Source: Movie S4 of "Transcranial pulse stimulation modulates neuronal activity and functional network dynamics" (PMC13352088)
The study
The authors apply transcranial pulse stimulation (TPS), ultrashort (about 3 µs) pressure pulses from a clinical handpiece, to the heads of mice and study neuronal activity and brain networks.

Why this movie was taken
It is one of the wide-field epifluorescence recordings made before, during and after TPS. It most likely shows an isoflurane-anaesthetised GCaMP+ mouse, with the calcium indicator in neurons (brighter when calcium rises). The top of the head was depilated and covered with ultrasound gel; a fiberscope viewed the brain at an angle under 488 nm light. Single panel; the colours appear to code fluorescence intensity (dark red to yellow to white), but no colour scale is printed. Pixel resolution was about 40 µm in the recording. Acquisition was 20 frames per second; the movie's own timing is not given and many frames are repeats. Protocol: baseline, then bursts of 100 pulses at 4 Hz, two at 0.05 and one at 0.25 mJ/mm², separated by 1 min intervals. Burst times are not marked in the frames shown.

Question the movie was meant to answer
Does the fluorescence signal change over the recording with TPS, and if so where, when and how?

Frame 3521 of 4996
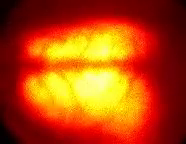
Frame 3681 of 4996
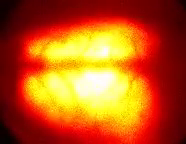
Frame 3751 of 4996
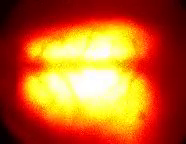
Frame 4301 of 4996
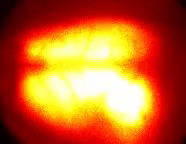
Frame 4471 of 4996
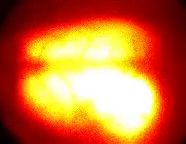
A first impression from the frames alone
A small marginal patch turns relatively dim with the shared rise, and the focus later starts just inward of it. Frames: as both hemispheres brighten near 3673-3691 this patch does not follow and becomes a notch (clear at 3751 and 3850); the focus appears close by from 3934, and an indentation remains visible to about 4471. The notes report the same order at a similar place in one companion recording. Inference: one local disturbance may cause both, for example a small bleed, vessel constriction with ischaemia, cavitation or compressed tissue, with the focus starting at its border where tissue is stressed but still excitable. A bubble or gel displacement above the patch would mark the pressure site without any tissue damage.

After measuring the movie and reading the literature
Dim spot precedes pulse-triggered brain wave
In both available mouse recordings where strong pressure pulses set off a spreading wave of brain depolarization, a small patch at the back outer edge of the same hemisphere became dim relative to its surroundings seconds earlier; its cause is unknown, and a similar patch in a third recording was not followed by a wave.

First, what cannot be shown: no channel here separates blood, bubble, tissue injury or lost calcium signal, and the pressure site is not located, so cause and any causal role are untested. Three tests also went against the reading. A comparable dim patch appears in the 1 wave-free GCaMP+ movie, elsewhere and with no wave; the patch is no nearer the wave start than chance allows (14.8% and 10.1% of the hemisphere); and the patch does not scale as a pure absorber would.

What is seen is firm. In the main movie a patch 6-7 pixels wide at the posterior-lateral edge stops following the shared brightening. Its ratio to a matched ring falls from 1.01 to 0.87 between about 3664 and 3718, below all 1546 null discs, without motion. The focus grows from about 3840 and passes threshold at 3934, so the patch leads by roughly 9-14 s. The focus is 21.6 pixels away and the wave later treats the patch like its surroundings, so 'just outside the focus' is too strong.

In supplement-4 the patch drops 28% below baseline from the nominal burst start, expands, and partly refills. Measured against the pre-burst baseline, the wave begins on its rim at 3799 and reaches its centre last, at 3889. I withdraw my earlier estimate that it began in the patch. The order, dim patch then wave, holds in 2 of 2 wave movies. The GCaMP- movie shows none. Since all 3 GCaMP+ movies opened show some dim patch, dimming does not predict a wave; only the posterior-lateral site is peculiar to the wave movies.

A vascular change or small bleed is my leading reading at about 35%. A bubble or gel shift (about 25%) is favoured by light bands outside the brain in this movie. Local injury or weakened neuronal signal (about 20%) is favoured by the low slope, 0.66. Fluctuations persist at lower gain, with overlapping intervals.

Fig. 1, the text read and the supplement report the wave but no preceding patch; the authors state no damage. The nearest paper opened, PMC3885400, already shows a transcranial shock wave causing spreading depolarization with vascular change. What remains new is a focal dimming seconds before the wave, in two recordings. Haemoglobin reflectance or sections of these brains would settle its cause.

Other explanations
1. Bubble or displaced gel/water (about 25%). FOR: light bands beyond the brain occur in the main movie (1975-2500; 2815-2900, the latter passing the later patch site). AGAINST: fixed within about 1 px; no such band in the frames around 3700. Not excluded.
2. Reduced neuronal calcium signal or tissue injury at the pressure site (about 20%). FOR: patch follows the slow rise with slope 0.66, not 0.87; wave reaches the patch centre last in supplement-4. AGAINST: fluctuations persist; the wave later brightens it; scatter from neighbours limits both points.
3. Vessel constriction with ischaemia, wave from the rim (about 15%). FOR: rim start in supplement-4; broad dimming ahead of the wave later in main. AGAINST: 28% drop in under 2 s; less blood should brighten; in main the wave starts far from the rim.
4. Heating quenches GCaMP (about 5%): PMC10871046. AGAINST: 3 us pulses; main patch outlasts the nominal burst end near 4100.
5. Display, codec or motion artefact: not supported.
6. Patch and wave both mark the pressure hot spot, or coincide by chance, without a causal link: compatible with all counts, including the wave-free patch; overlaps 1-4.

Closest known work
Nearest: PMC3885400 (opened, passages): a laser-induced shock wave through the rat skull causes spreading depolarization (2.0-2.4 mm/min), early vessel dilation then long constriction, oligemia; dural haemorrhage in some cases, little or none in cortex. Same: transcranial pressure wave, then depolarization wave with vascular change. Differs: rat, single 60-120 MPa pulses, reflectance and DC potential. Left as new: a small focal dim patch in GCaMP images seconds before a pulse-evoked wave, in 2 recordings.
PMC13352088 (source; opened): same wave and movies, patch not described.
PMC6893232 (opened, passages): closed-skull impact in mice triggers depolarizations originating near the impact site; blood-flow readout.
PMC9769131 (opened, passages): focused shock waves with microbubbles in rats, microscopic haemorrhage in 20% after 10 pulses; no wave imaging.
PMC10871046 (opened, passages): ultrasound heating transiently dims GCaMP in fiberscope imaging.
Search results only: PMC3197572, PMC7232561, PMC4625004.

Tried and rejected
Motion: at most 0.14 px, rejected. Regional variation: patches lie below every null disc in main and supplement-4, but so does the wave-free patch in supplement-2. Patch as the wave's starting point in main: rejected. Wave starting inside the supplement-4 patch: withdrawn after using the pre-burst baseline. Pure shadow or absorber: does not fit alone. Patch-focus nearness as evidence: within chance. 4 Hz alias search for the pulse site: uninformative, so handpiece position is untested. Wave speed in mm/min: pixel size uncertain, not given.

